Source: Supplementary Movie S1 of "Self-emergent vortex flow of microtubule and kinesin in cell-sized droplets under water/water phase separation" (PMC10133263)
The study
A cell-free system, with no living cells. Dextran (DEX) and polyethylene glycol (PEG) in water separate into two aqueous phases, giving DEX-rich droplets in a PEG-rich surrounding solution. The authors mix in microtubules (MTs), an engineered four-headed kinesin (KIF5B head, Eg5 tail) that can cross-link MTs, and ATP, and study how the motor proteins behave in the droplets.

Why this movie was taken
It is the basic observation of droplets with ATP present (kinesin 52.5 nM, MTs 1.8 µM, ATP 10 mM). The solution was vortex-mixed for a few seconds, then imaged by confocal microscopy at room temperature. Droplets are semi-spherical and touch the bottom glass. Three panels show the same field: left, red, MTs labelled with ATTO647N; middle, green, kinesin fused to eGFP; right, grey, transmitted light, showing droplet outlines. The printed clock runs from 00:00 to 29:50 (read as min:s), about 10 s per frame; its zero relative to mixing is not stated. Scale bar 50 µm.

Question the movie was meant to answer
With ATP present, how do the distribution and motion of MTs and kinesin in the droplets change over time, if at all?

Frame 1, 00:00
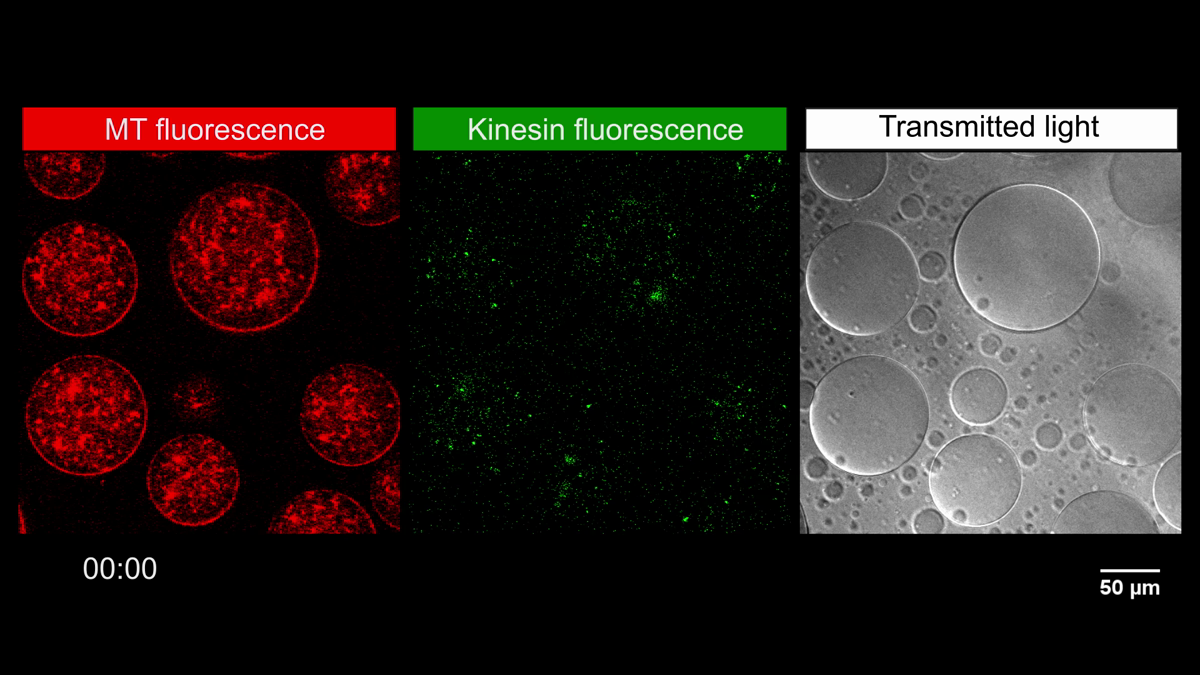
Microtubules are confined to the dextran-rich droplets: their label fills the large droplets and is almost absent from the surrounding PEG-rich phase. Each droplet therefore works as a cell-sized, membrane-free container bounded only by a liquid interface.

The engineered kinesin should carry KIF5B motor heads at both ends of an Eg5-type assembly, so one molecule can grip two microtubules. From other work on such motors, each head pair uses ATP to step toward a plus end, sliding antiparallel filaments apart and drawing others into bundles or asters. ATP is in vast excess over motor, though sustained stepping could eventually deplete it. The movie asks whether this activity reorganizes the filaments and the motor itself, and for how long.

At clock zero, microtubules form a coarse mesh with brighter clumps scattered throughout each droplet, probably bundles made by kinesin cross-linking, by polymer crowding, or both. A thin microtubule-rich rim also lines the interface, suggesting that filaments adsorb there or lie along the boundary. Kinesin is faint and punctate, loosely concentrated where the droplets are, with a few brighter clusters, but no collective pattern. Mixing has left the network dispersed, without one dominant aggregate; a single frame cannot show whether it is already moving.

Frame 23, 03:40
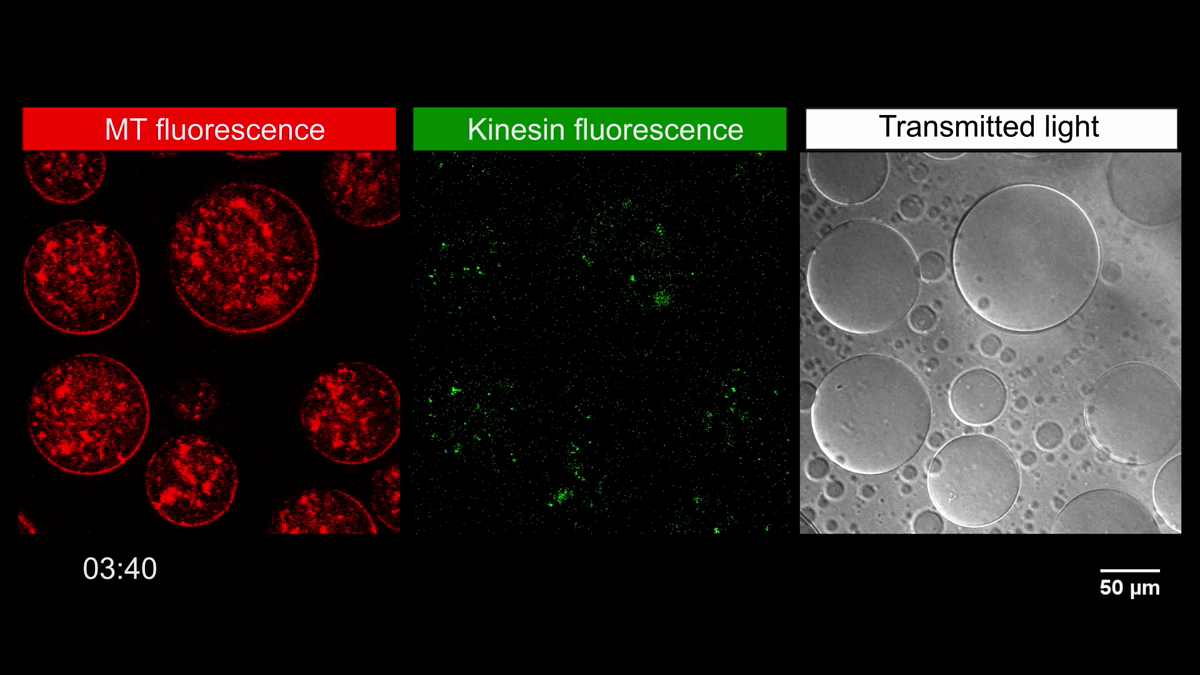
Microtubules are gathering into coarser bundles, and the network in each large droplet is already moving. In the lower-left and right-edge droplets the filaments turn counterclockwise as a single swirl, at about 40–50 nm/s; in the largest they drift across the interior toward the side facing the upper-left droplet. At this size viscosity would stop motion left by mixing almost at once, so minutes of circulation need a continuing drive: probably motors pulling on the network, or slow flow around the droplets, which themselves shift by a few micrometres.

Bundling is local. The smaller droplet beside the lower-left one condenses most, its fairly even mesh becoming thick, branched aggregates separated by gaps, while larger droplets coarsen less. Its kinesin cluster brightens where a dense microtubule clump lies, and the largest droplet's cluster also sits on a clump, so motors are probably cross-linking there; crowding could contribute.

The microtubule rim is starting to open: in the lower-left droplet, where it was almost complete, it now covers about three quarters of the outline. Droplets stay round, although a small one overlapping the small lower droplet vanishes between 02:30 and 03:10, probably by coalescing.

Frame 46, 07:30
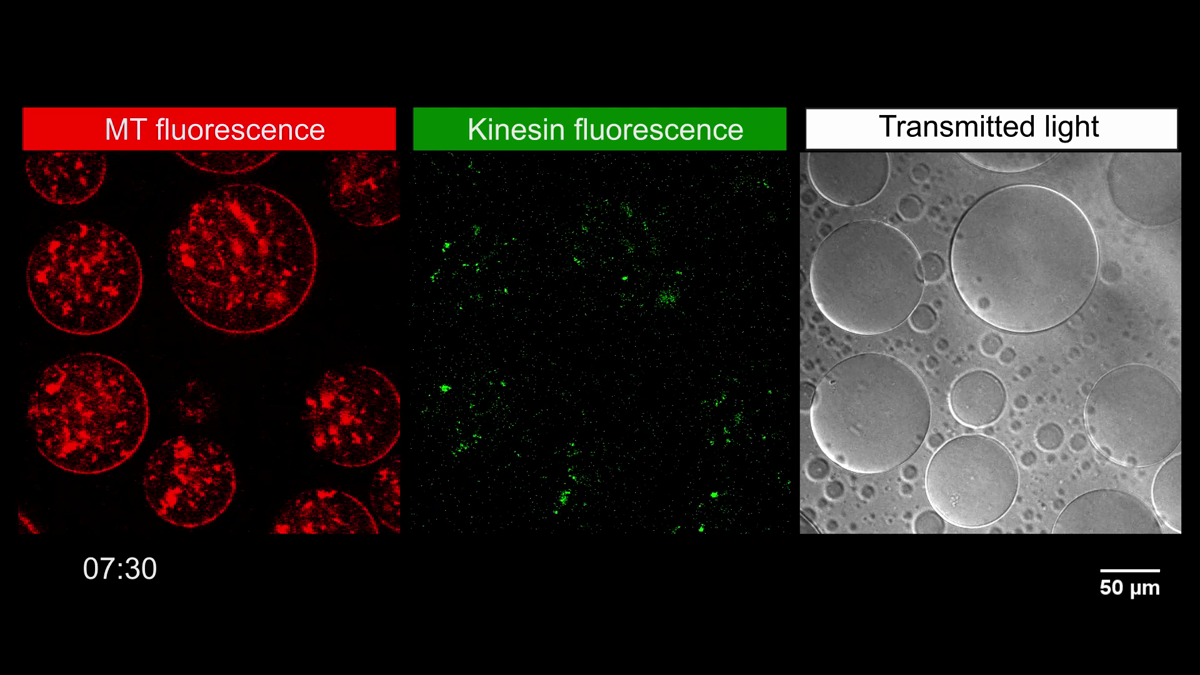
The microtubule networks keep coarsening while slow bulk movement carries them along. In the upper-left and largest droplets the fine mesh between clumps thins, leaving discrete aggregates; filaments are probably being drawn into nearby bundles, although settling out of the plane could also thin the mesh. In the largest droplet the interior streams at about 40 nm/s toward the side facing the upper-left droplet, and the long bundle rides with it for roughly 10 µm, with little turning. The swirls in the lower-left and right-edge droplets weaken.

The microtubule rim retreats on that same side of the lower-left and largest droplets, yet stays bright on the other. A rim lost on one side only suggests that filaments at the interface are being pulled or swept toward the bright side.

In the small lower droplet, kinesin stays concentrated on a dense microtubule mass that transmitted light has shown as a granular patch from the start. In the lower-left droplet a kinesin spot brightens over a clump near the interface. This overlap favours motor cross-linking without excluding passive bundling. One droplet above the largest enlarges abruptly at about 04:00, and a small one beside the small lower droplet vanishes at 07:20, both probably coalescences.

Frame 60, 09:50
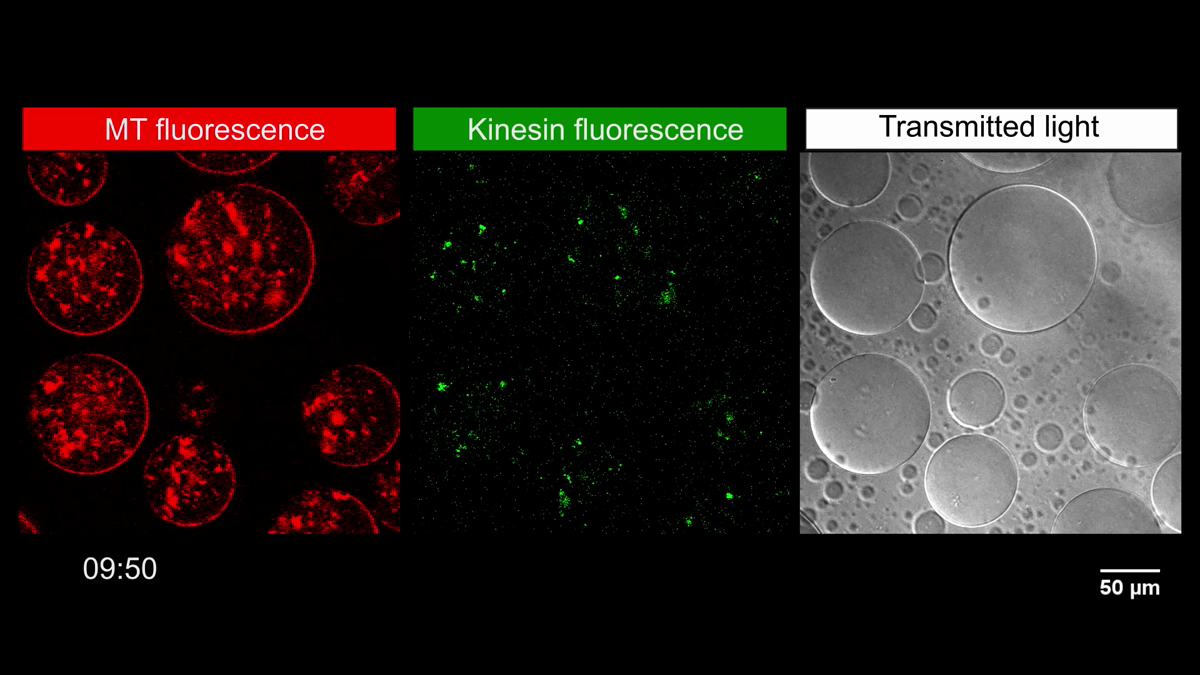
The flow is reorganizing from single swirls into a directed stream, and microtubule clumps merge as it carries them. In the largest and right-edge droplets the interior now streams at nearly 60 nm/s, in the same direction in both, while the earlier rotation has almost gone from the largest. In the right-edge droplet, separate aggregates join into an arched strand and a compact mass in the half they are carried toward, leaving the other half sparse.

Material at the interface goes the other way: in the bottom droplet a bright kinesin cluster with its microtubule clump slides about 14 µm along the boundary, near 0.1 µm/s, while the outline stays put. A central stream with return along the interface is the pattern expected if the interfacial layer itself is being pulled toward one pole. The microtubule rim fits that, fading further on the side the stream reaches. Motors contracting the rim network are the likely drive, though this view cannot exclude an external one.

Kinesin spots become more distinct in the upper-left droplet, while the cluster in the small lower droplet dims by about a fifth; its granular patch remains. The long bundle in the largest droplet turns by about 15° and keeps drifting with the stream.

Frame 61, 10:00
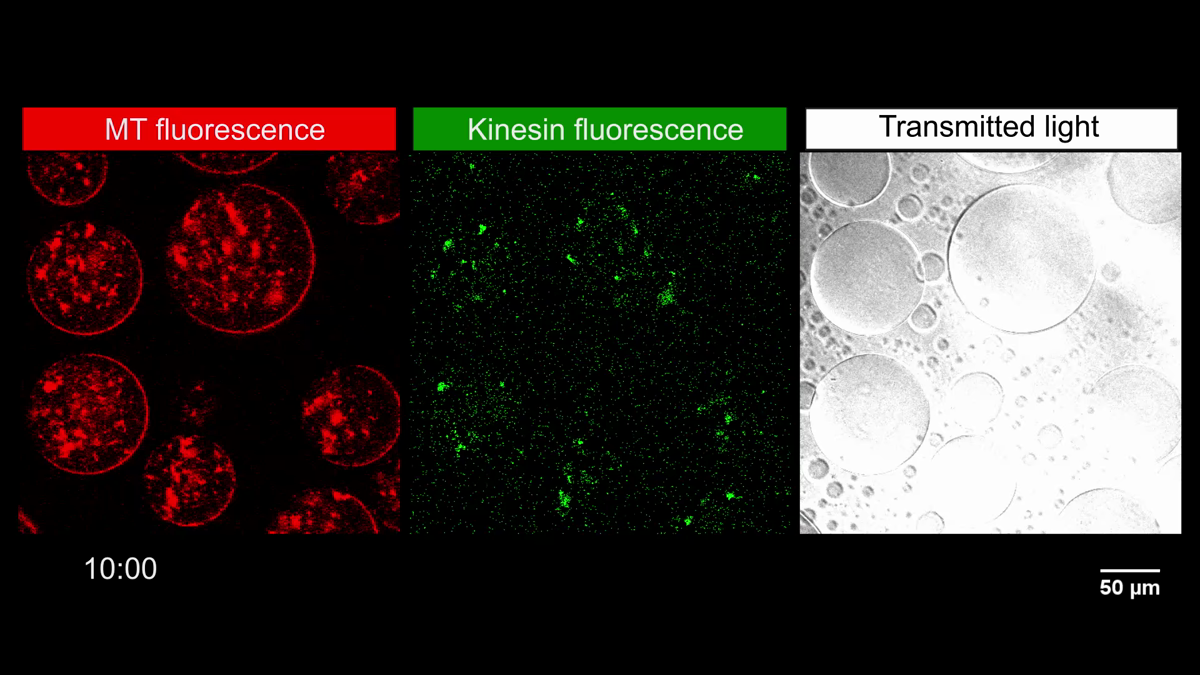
The microtubule networks and kinesin clusters do not visibly reorganize over these 10 s. The long bundle in the largest droplet, the arched strand at the right edge and the main kinesin clusters keep their places, and the droplets keep their outlines. That fits the slow pace seen so far: material carried at under 0.1 µm/s would shift less than 1 µm in this time, so transport and regrouping here take minutes, even though single KIF5B motors in other work step far faster.

The sudden whitening in transmitted light is an illumination change, not dissolution or fusion of droplets, since the microtubule-filled droplets and their rims are unaltered. The faint kinesin speckle rises at the same moment across droplets and PEG-rich phase alike, so it is probably stray light raising the background. It should not be read as motors detaching from microtubules or leaking out of the dextran phase.

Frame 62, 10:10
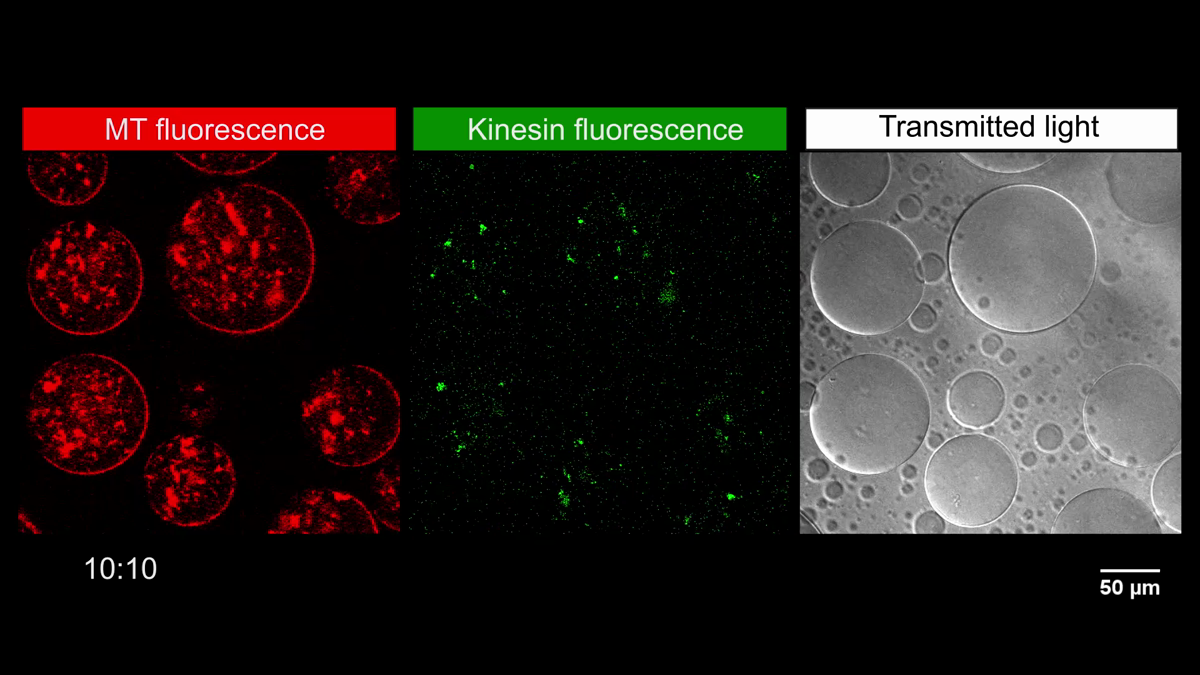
The microtubule–kinesin system holds its arrangement over these 10 s. Microtubule clumps, the long bundle in the largest droplet and the rims all stay in place, and the main kinesin clusters remain as the diffuse speckle falls back. That speckle drops across droplets and PEG-rich phase together, just as transmitted light recovers, which supports the stray-light reading: the brief rise was not motor release, and its loss is not rebinding. The persistent clusters are therefore genuine local accumulations of kinesin.

With outlines clear again, the droplets prove round and unfused, even where a small one overlaps the upper-left droplet in projection, so internal contraction still does not visibly deform the interface. Many small droplets show little or no microtubule signal. Because droplets sit as domes on the glass, the confocal plane may pass near or above their tops, though they could also hold few filaments; darkness there need not mean that microtubules are absent.

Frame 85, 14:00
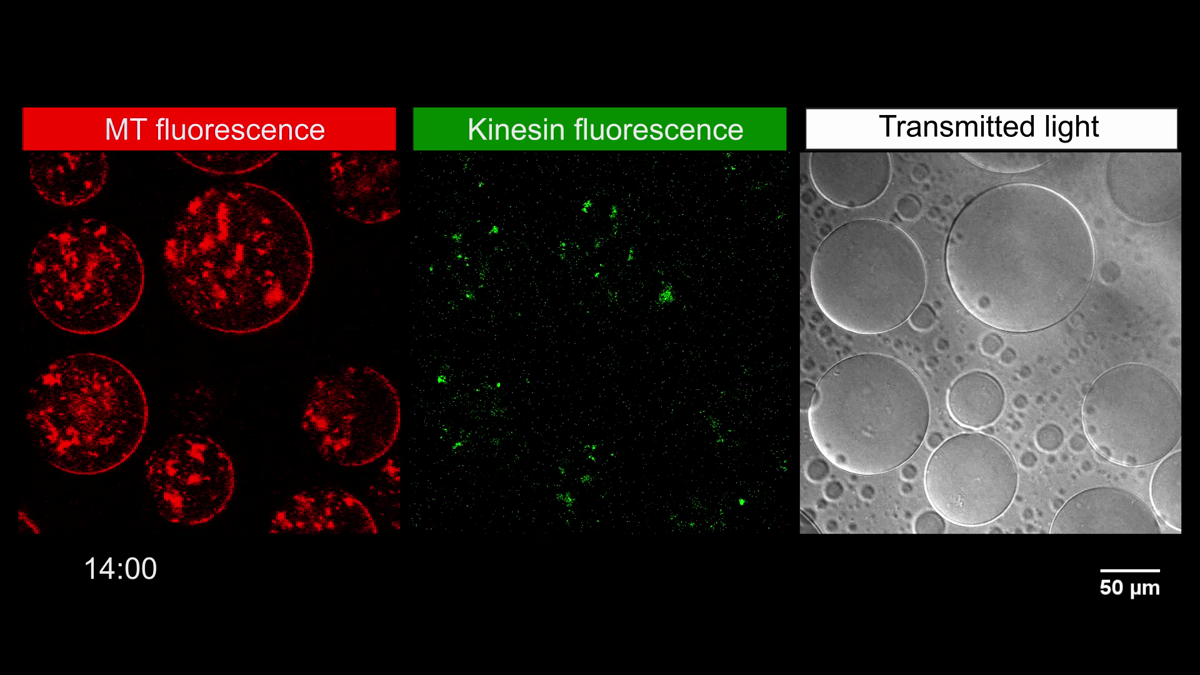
A vortex is closing in the largest droplet, with the long bundle inside it. Microtubules stream through the middle at about 60 nm/s, away from the bright rim, and turn back along the interface, so the bundle lies in a clockwise whirl and itself rotates clockwise by about 30°, keeping its length. Rotation with the surrounding material means the bundle is being carried by flow rather than hauled by a few neighbours. The microtubule rim remains bright on the far side and keeps receding where the stream arrives. Motors contracting the interfacial network toward the bright side would drive just this return flow.

The dense patch beside the bright rim sits out of the stream and hardly moves; kinesin there condenses from a haze into a compact cluster, its peak rising by about half, which fits motors and filaments gathering together locally.

The right-edge droplet streams slightly faster, about 70 nm/s. Its central mass is swept to the side and partly leaves the plane, so both microtubule and kinesin signal fall.

The small droplet between the upper-left and largest droplets disappears at 11:20, probably by coalescing with the upper-left one it overlapped. The large droplets stay round, as expected if interfacial tension restores their shape.

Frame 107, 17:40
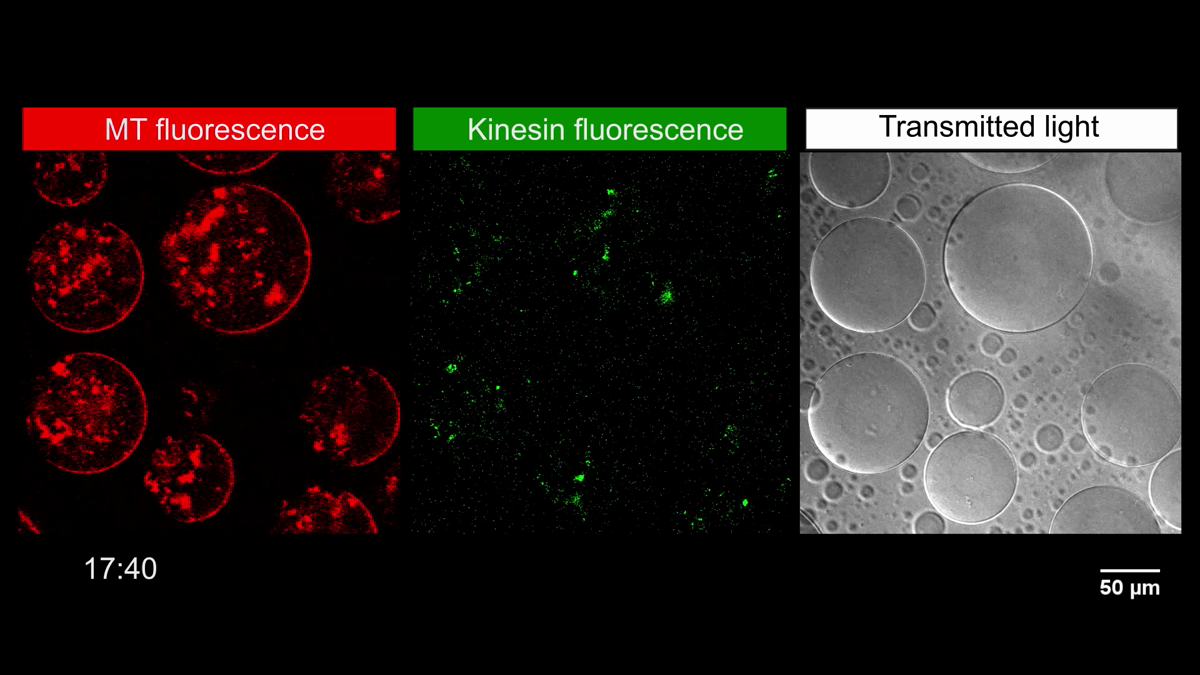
The vortex in the largest droplet strengthens and carries the network around with it. The central stream reaches about 75 nm/s, and the long bundle turns roughly another 50° clockwise, with the whirl around it. Its lower end meets clumps that the stream has brought to the interface, so together they form a nearly continuous strand along one side. The dense patch near the bright rim hardly moves because it lies outside the stream, and its compact kinesin cluster persists, so the droplet is not rotating as a whole.

The same pattern now appears elsewhere. In the upper-left droplet microtubules circle clockwise in one half, and in the lower-left one a clump with its kinesin slides about 15 µm along the interface toward the bright rim, at roughly 60 nm/s. A shared layout in several droplets points to one mechanism, probably motor contraction of the interfacial microtubule layer with return flow through the middle.

The right-edge droplet keeps losing its central aggregate, leaving most signal toward one side of the stream. Kinesin brightens in the small lower droplet over a microtubule clump. Short strands emerge in a previously near-dark small droplet, through bundling or entry into the plane. A small droplet overlapping the largest vanishes between 15:10 and 15:40, probably another coalescence.

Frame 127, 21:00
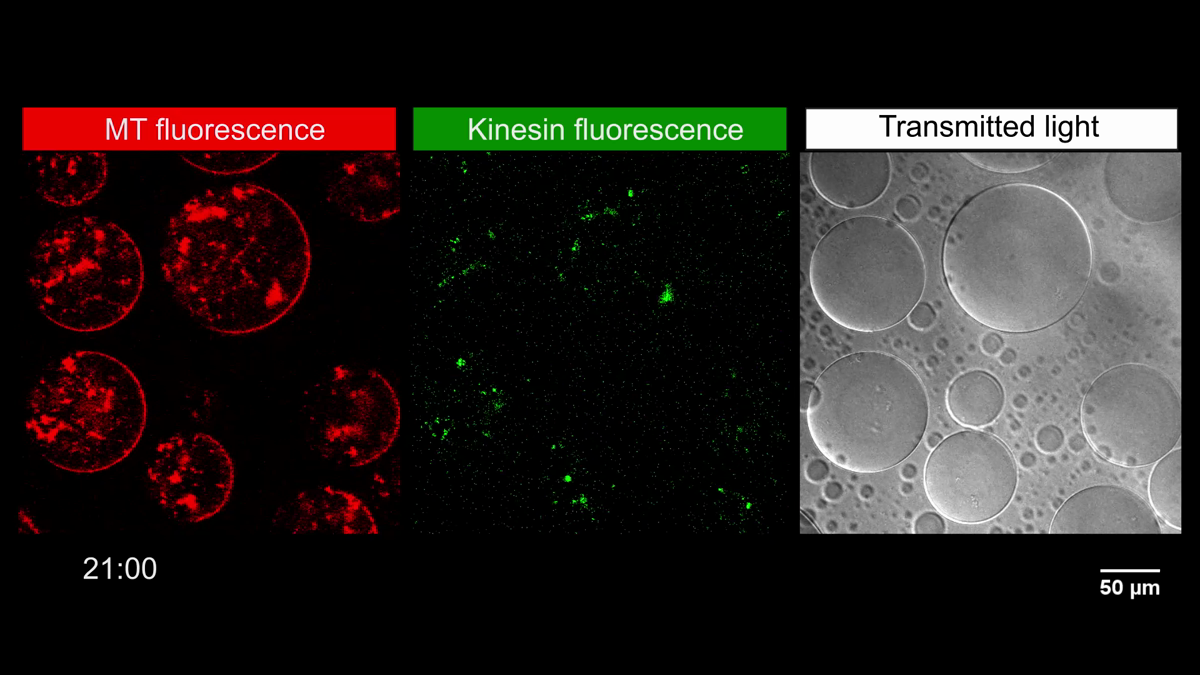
The circulation is now strong enough to pull apart and sort the largest droplet's network. Its central stream runs at about 80 nm/s: a short inner clump travels roughly 25 µm with it, at 0.13 µm/s, taking its kinesin spot along, while a clump at the interface moves about 15 µm the opposite way. The nearly continuous strand breaks because its parts lie in different streams; the long bundle, in the whirl between them, turns a further 35° and compacts. Inward and return streams in one droplet make this a vortex, not drift of the droplet, which shifts by only a micrometre or two.

The dense patch near the bright rim stays put and tightens, and its kinesin brightens by about a quarter, so motors gather where the material is not carried away.

The upper-left droplet's clockwise vortex also strengthens. Kinesin lines up along its central strand and along the turning bundle, showing motor decoration of bundles. In the lower-left droplet the clump at the interface keeps sliding toward the bright rim but slows to about 45 nm/s, as expected where the moving layer runs into the rim. In the small lower droplet a kinesin-rich clump shifts about 10 µm along the central stream and stays bright.

